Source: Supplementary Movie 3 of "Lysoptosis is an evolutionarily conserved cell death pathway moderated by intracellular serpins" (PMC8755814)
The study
The authors ask what part lysosomes play in cell death, and whether protease inhibitors in the cytosol (serpins) affect it. They compare cells with and without the serpin gene mSerpinb3a (mouse) or SERPINB3 (human) under several stresses.

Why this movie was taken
It shows wild-type (mSerpinb3a+/+, BALB/c) cells under hypotonic stress, in 25% DPBS (diluted saline). Companion movies show knockout cells in 25% DPBS and both genotypes in 100% DPBS. The cells are epithelial cells in fetal intestinal explant cultures, grown from embryonic mouse intestine. Red is 10 kDa TMR-labelled dextran, loaded beforehand and chased into endolysosomes, to report lysosomal content. Green is Sytox Green, a dye used to report plasma membrane permeability; Sytox-positive nuclei are scored as dead. Single panel, live confocal imaging; z-series were taken every 2 min for 1 h, which fits the 31 frames. No clock or scale bar is visible in the frames supplied.

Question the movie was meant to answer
Do the red and green signals change in these cells during the hour, in which cells, and how are any changes related in time?

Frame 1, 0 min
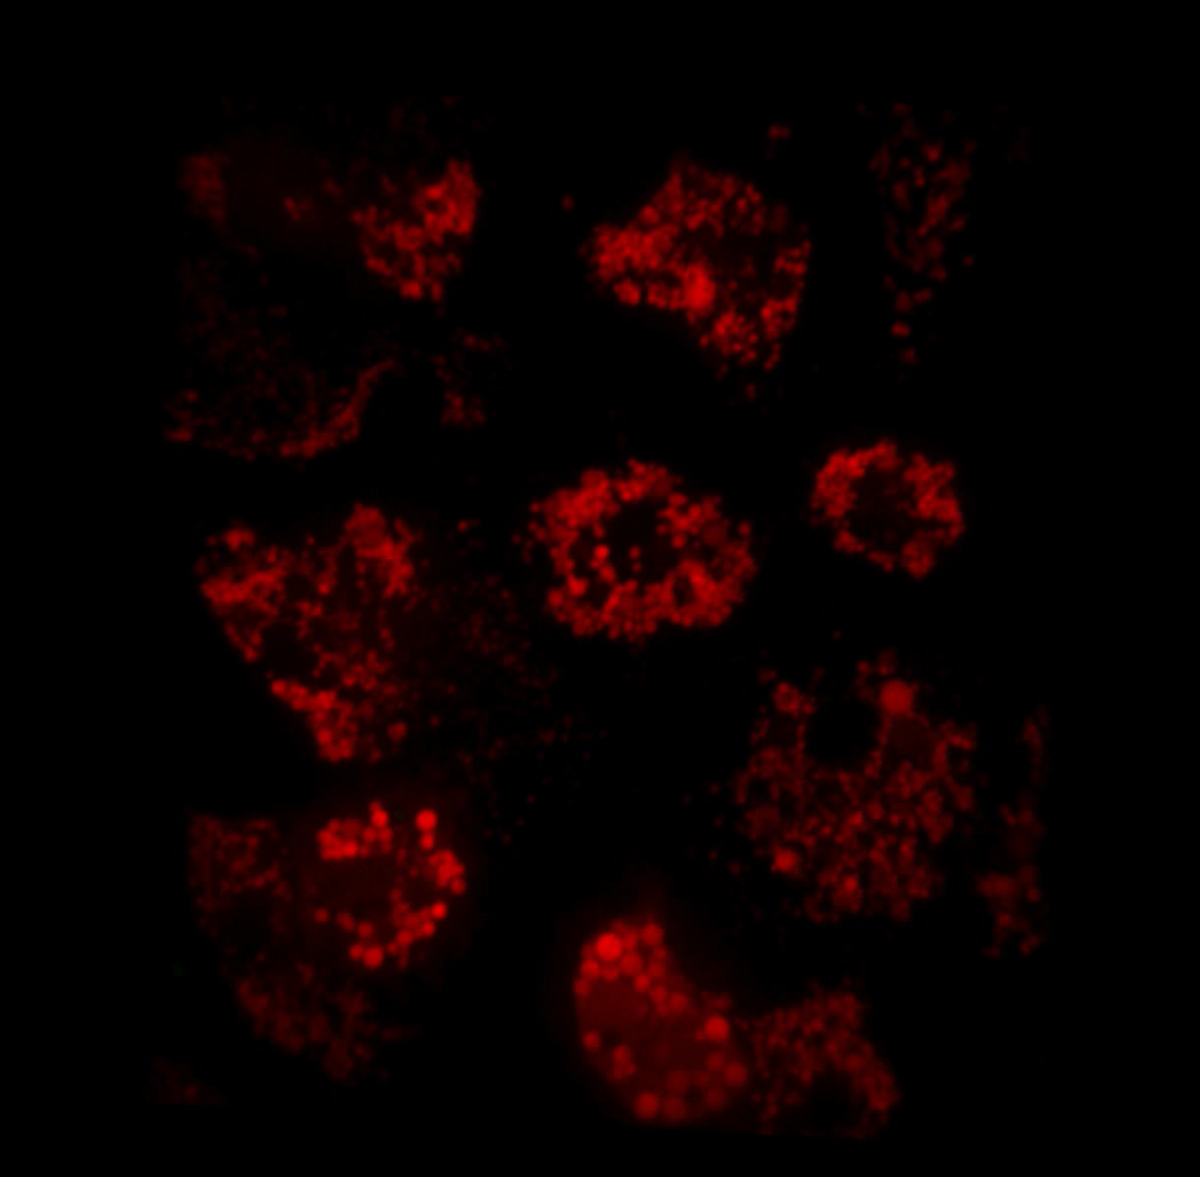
These intestinal epithelial cells have packed endocytosed 10 kDa dextran into their endolysosomes, the acidic compartments where cathepsins digest cargo. In most cells the dextran is still confined there: it fills crowded puncta around a dark, dextran-free nucleus, so those lysosomal membranes are holding. Cells differ widely in how much they carry, probably because uptake varied.

The 25% DPBS draws water into the cell, and the cell normally limits swelling by releasing K+, Cl- and organic osmolytes. Water can also swell lysosomes and strain their membranes. If these rupture, dextran should spread through the cytosol and, being small enough for nuclear pores, into the nucleus, while cathepsins may escape too. Cytosolic Serpinb3a, present in these wild-type cells, could inhibit some of those proteases. Sytox Green reports a later or separate failure, since it reaches DNA only when the plasma membrane is breached.

No nucleus is clearly Sytox-positive yet, so plasma membranes appear intact. The cells are not uniform, however. One near the bottom holds large, round dextran vesicles amid a diffuse haze that covers its probable nuclear area, and a lower-left neighbour shows a weaker version. Both probably have swollen, already leaking lysosomes, though out-of-focus light could contribute to the haze.

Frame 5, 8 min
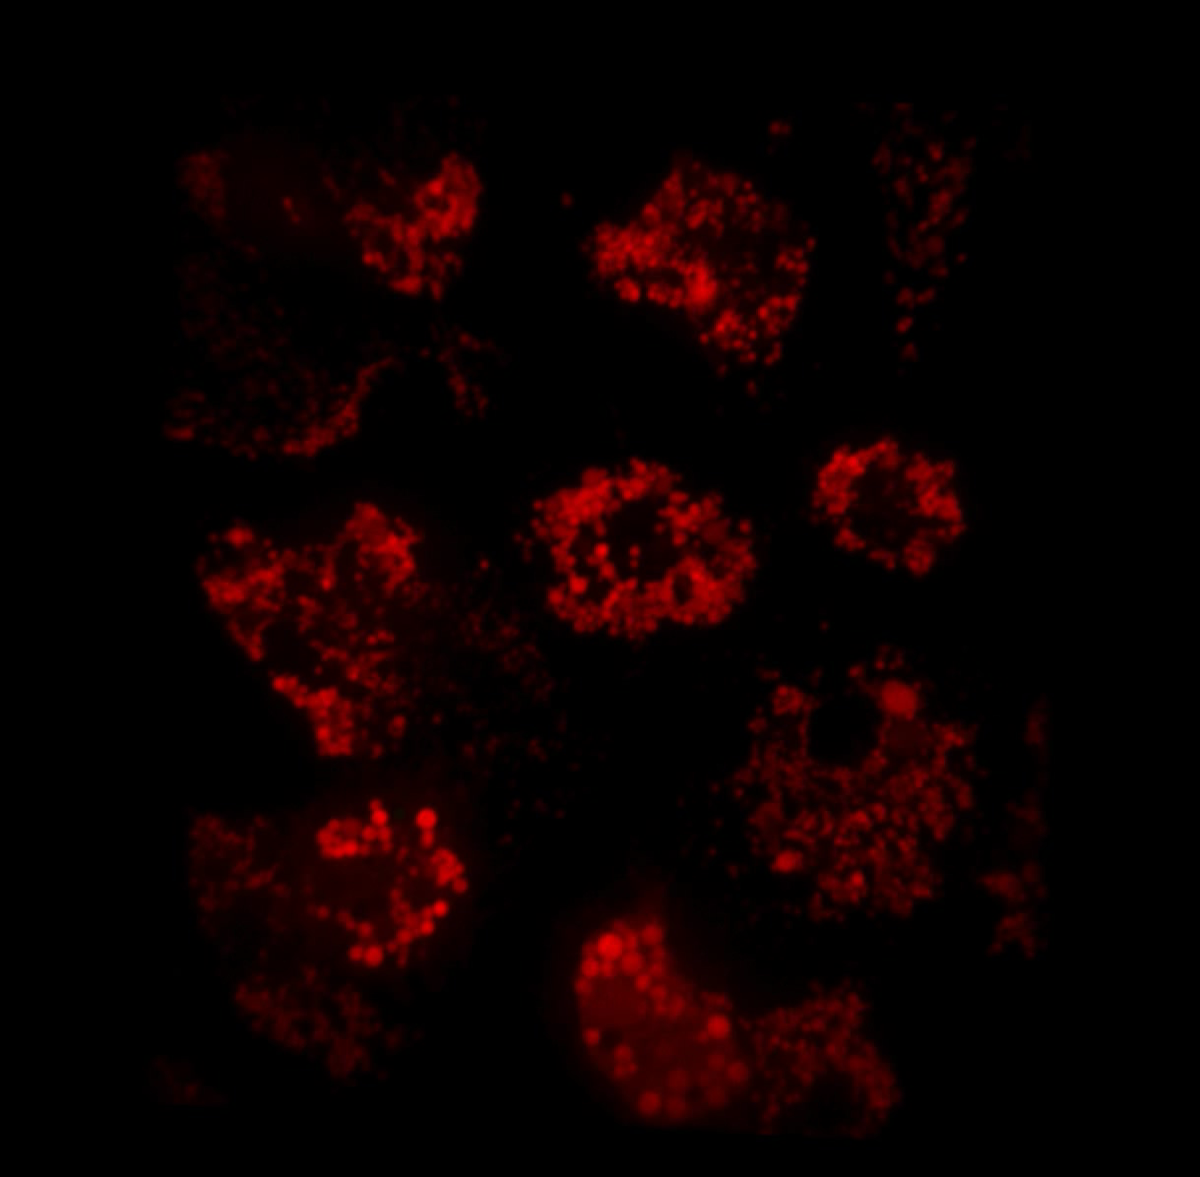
The lysosomes in most cells withstand these first 8 minutes of hypotonic stress. Dextran stays in discrete puncta, dark nuclear areas such as that of the central ring-shaped cell do not fill, and no nucleus becomes Sytox-positive, so there is no sign of plasma membrane rupture. In other epithelia, osmotic swelling peaks and volume recovery begins within minutes, so these cells may already have met much of the initial water load. Their borders are unlabelled, however, so swelling itself cannot be judged.

Puncta shift position in several cells, including the upper-left cluster and the large lower-right cell, consistent with continuing organelle transport, though swelling or focus drift could also move them.

The bottom cell keeps its large vesicles and diffuse dextran without a clear increase. Any leak there probably occurred mostly before recording and has slowed or stopped, or involved only some lysosomes. Its Sytox-negative state suggests that lysosomal leakage, if real, need not immediately breach the plasma membrane.

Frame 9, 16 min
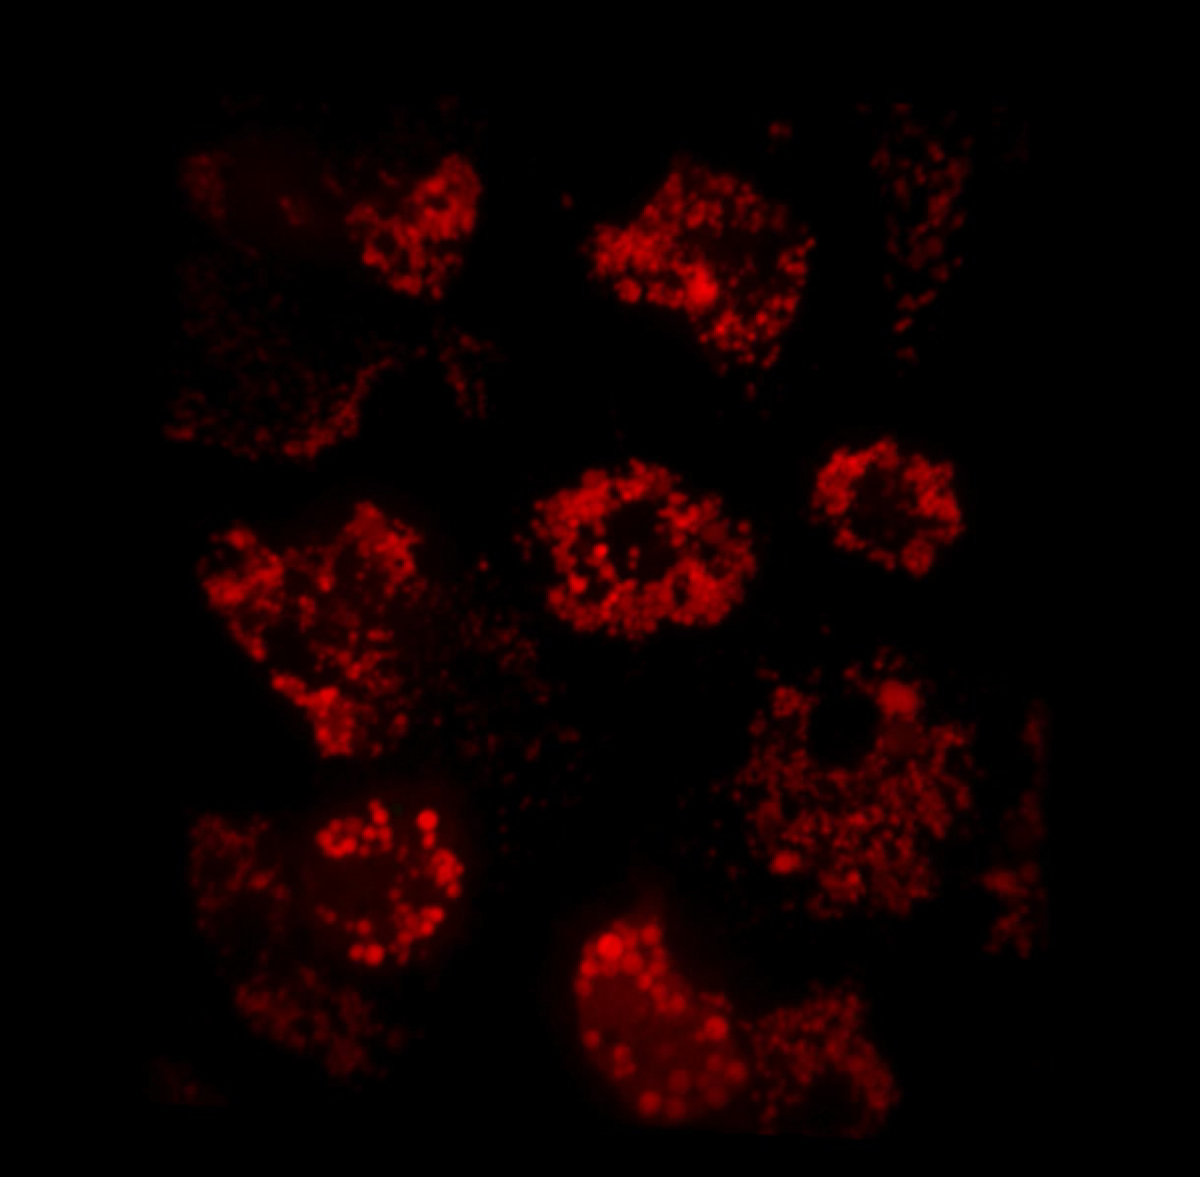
These cells still hold a steady state at 16 minutes: the endolysosomes keep their dextran as discrete puncta, the dark nuclear areas of the central and right-hand ring-shaped cells stay unfilled, and no nucleus takes up Sytox. The lysosomal and plasma membranes of most cells therefore appear to be coping, probably because osmolyte release has relieved much of the initial swelling.

The sparse, dim endolysosomes between the left and central cells change position from one time point to the next while neighbouring clusters barely shift. Whole-field drift is thus an unlikely explanation, and these cells are probably still moving organelles along their cytoskeleton.

The bottom cell's large vesicles stay almost fixed, and its diffuse dextran shows no clear rise, as does the weaker haze in the lower-left cell. Crowding may hold these vesicles in place. Size alone is a weaker explanation, since lysosomes swollen to twice their diameter in other cells diffused less but were still actively transported at normal speed [PMC3908945]. Neither cell is progressing visibly toward plasma membrane rupture, so the suspected leak remains stable rather than spreading.

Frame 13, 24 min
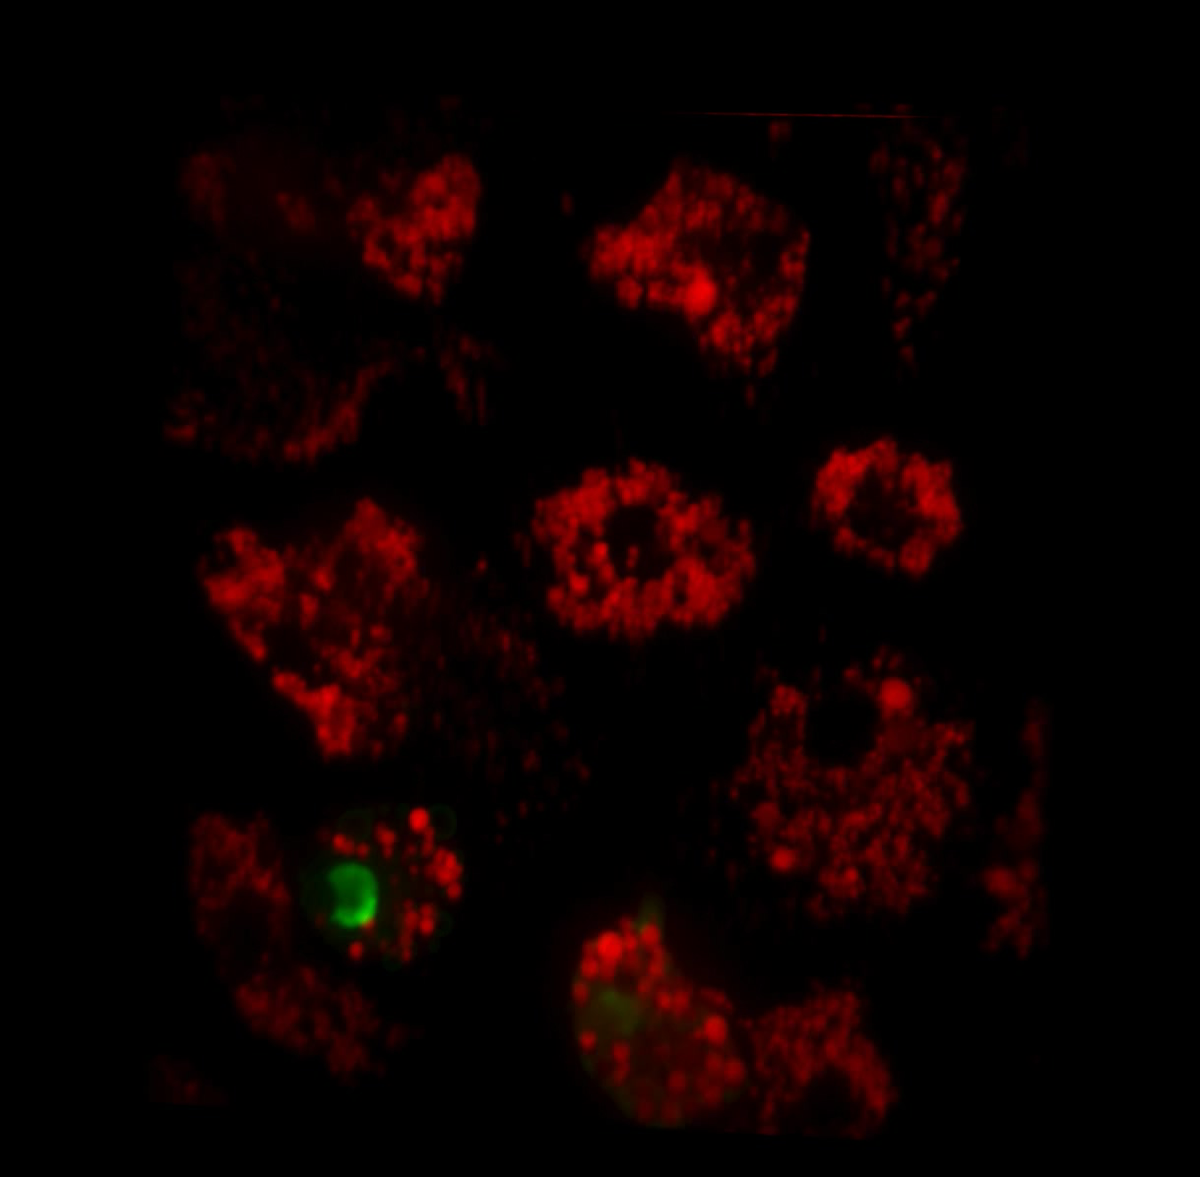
The plasma membranes of the two cells suspected of lysosomal leakage are now failing almost together. In the lower-left cell, diffuse dextran already covers the nuclear area while Sytox is barely a trace at 20 minutes; Sytox is clear in an oval nucleus at 22 minutes and strong by 24. The bottom cell's nucleus is also faintly stained at 22 minutes and more so, with patchy cytoplasmic Sytox, at 24. This order fits lysosomal leakage before plasma membrane rupture, with escaped cathepsins possibly contributing, though timing alone cannot prove it.

As Sytox floods the lower-left nucleus between 22 and 24 minutes, its dextran haze largely disappears, probably because free dextran escapes through the breach. It had persisted at 22 minutes, so the breach probably admitted the small dye before it passed 10 kDa dextran. Bright vesicles remain, so some lysosomes still hold their contents. The stained part of the nucleus is crescent-shaped, perhaps as chromatin condenses or because staining is incomplete, and faint rings at the cell margin are probably membrane blebs. The bottom cell's haze thins more gradually, from about 18 minutes.

Neighbours keep punctate dextran and Sytox-free nuclei, so death is confined to the cells that were already leaking.

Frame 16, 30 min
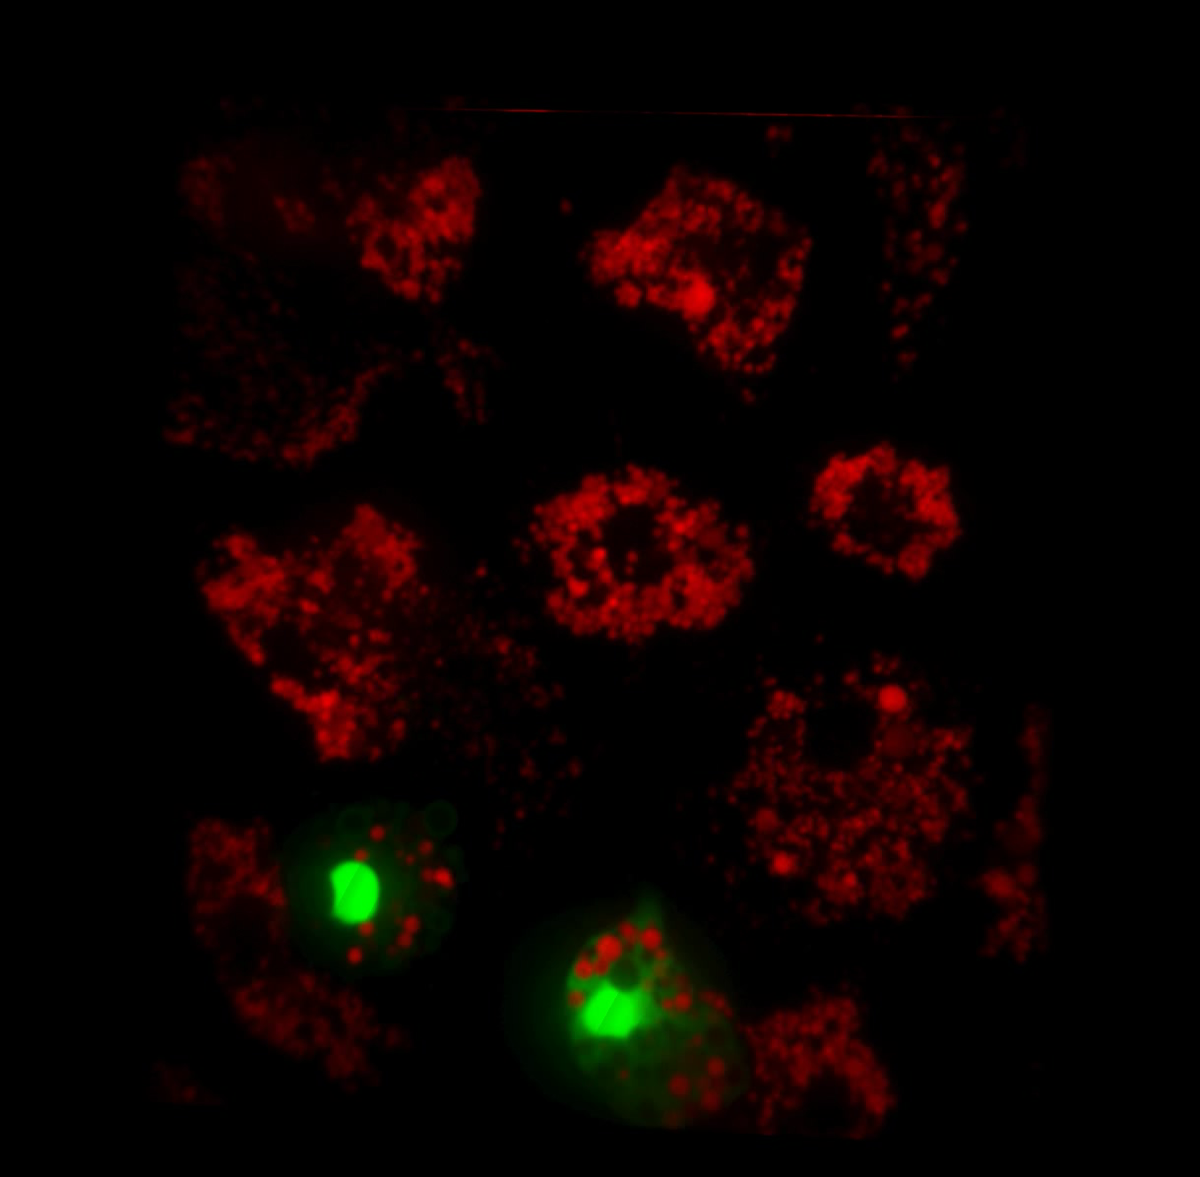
Both dying cells have now lost their plasma membrane barrier, and their surviving lysosomes are failing in turn. In the bottom cell, nuclear Sytox climbs from faint to intense within about four minutes, while most of its dextran haze fades in the first two, as expected if dye enters and small dextran escapes through the same breach. Sytox also lights its cytoplasm, probably by binding RNA, and leaves a round, dextran-free vacuole beside the nucleus unstained.

Dextran vesicles in both cells then dim or vanish, including the brightest one in the lower-left cell. Lysosomal loss therefore appears to have two phases, an early partial leak and a later one after rupture, perhaps because incoming Ca2+ and dilute medium now act on the organelles directly. Movement out of focus may explain some losses.

The lower-left nucleus fills in but stays notched, so its crescent was probably partly incomplete staining. Neighbours, even the one touching the bottom cell, keep punctate dextran and exclude Sytox, so death is not spreading.

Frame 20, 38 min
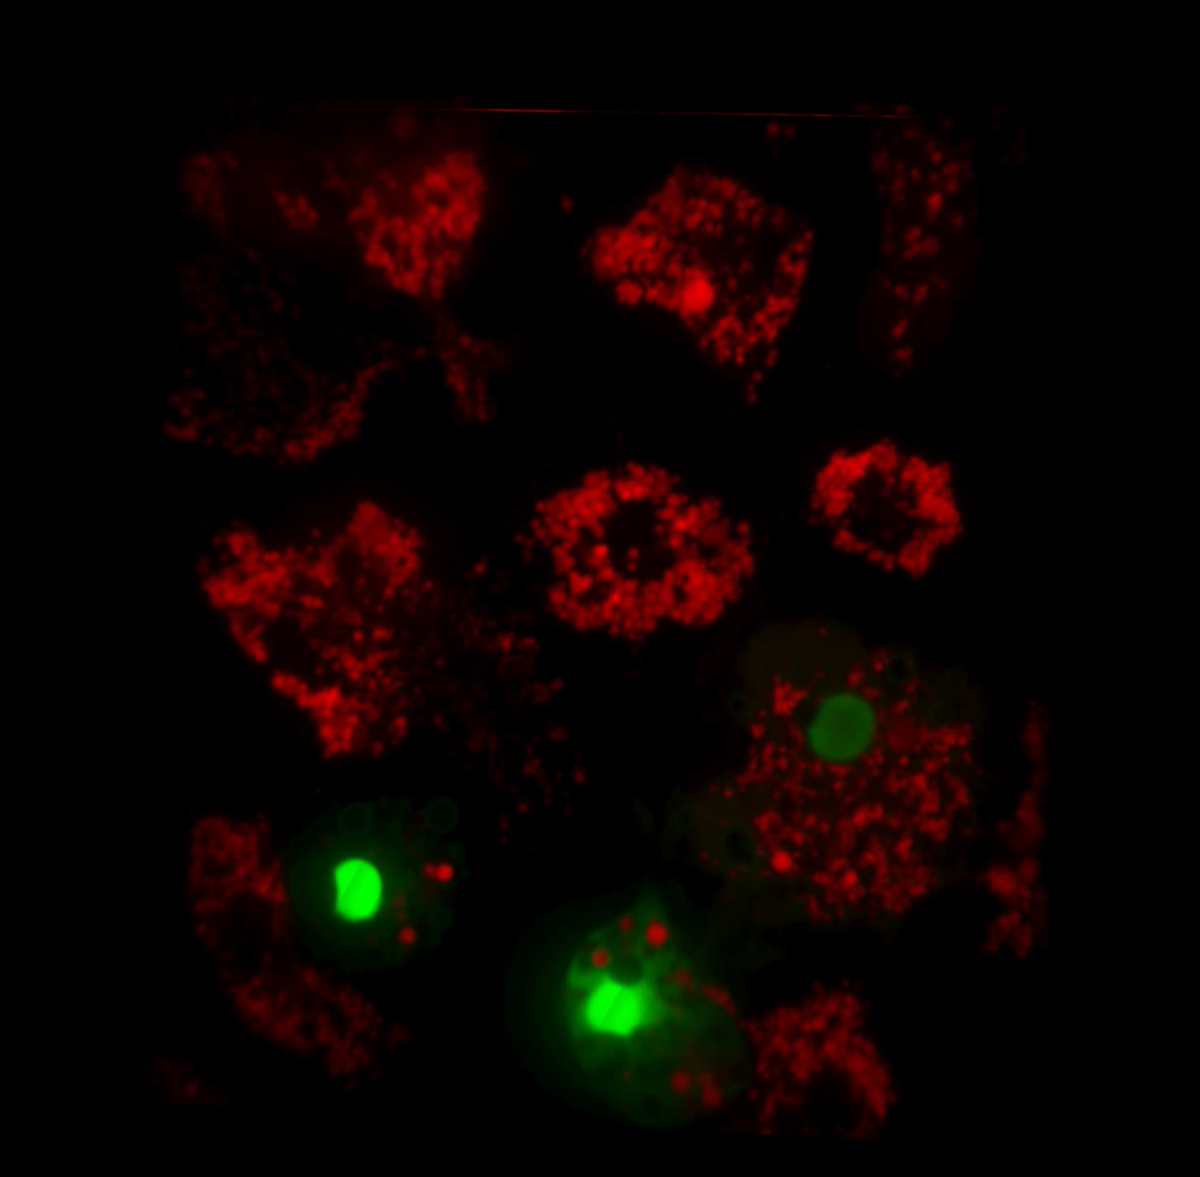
A third cell, the large lower-right one, now passes from intact lysosomes to a failing plasma membrane within the recording. At 30 minutes its nucleus is free of both signals. Trace dextran enters the nucleus at 32 minutes, when Sytox is still absent; Sytox then appears in the round nucleus at 34 and rises slowly through 38. Lysosomal leakage therefore leads by only about one 2-minute time point, close to the limit of what can be ordered, but in the same direction as in the first two cells.

Free dextran keeps rising in the nucleus and in the swollen-looking periphery through 38 minutes, so the first breach is probably small, admitting the dye while still retaining most of the larger dextran. The bright vesicle beside the nucleus persists at 34 minutes and vanishes by 36, probably adding to this pool. Most puncta still hold dextran.

The two earlier casualties keep losing vesicles one by one while adjacent ones stay bright, suggesting individual lysosomes rupture separately.

From about 32 to 34 minutes dextran also spreads around the upper-left cell's cluster and through the upper-right cell's body, without nuclear Sytox. The spreading signal outlines the upper-right cell, which favours early cytosolic leakage over focus blur. The bottom cell's touching neighbour remains intact, arguing against simple contact-driven death.

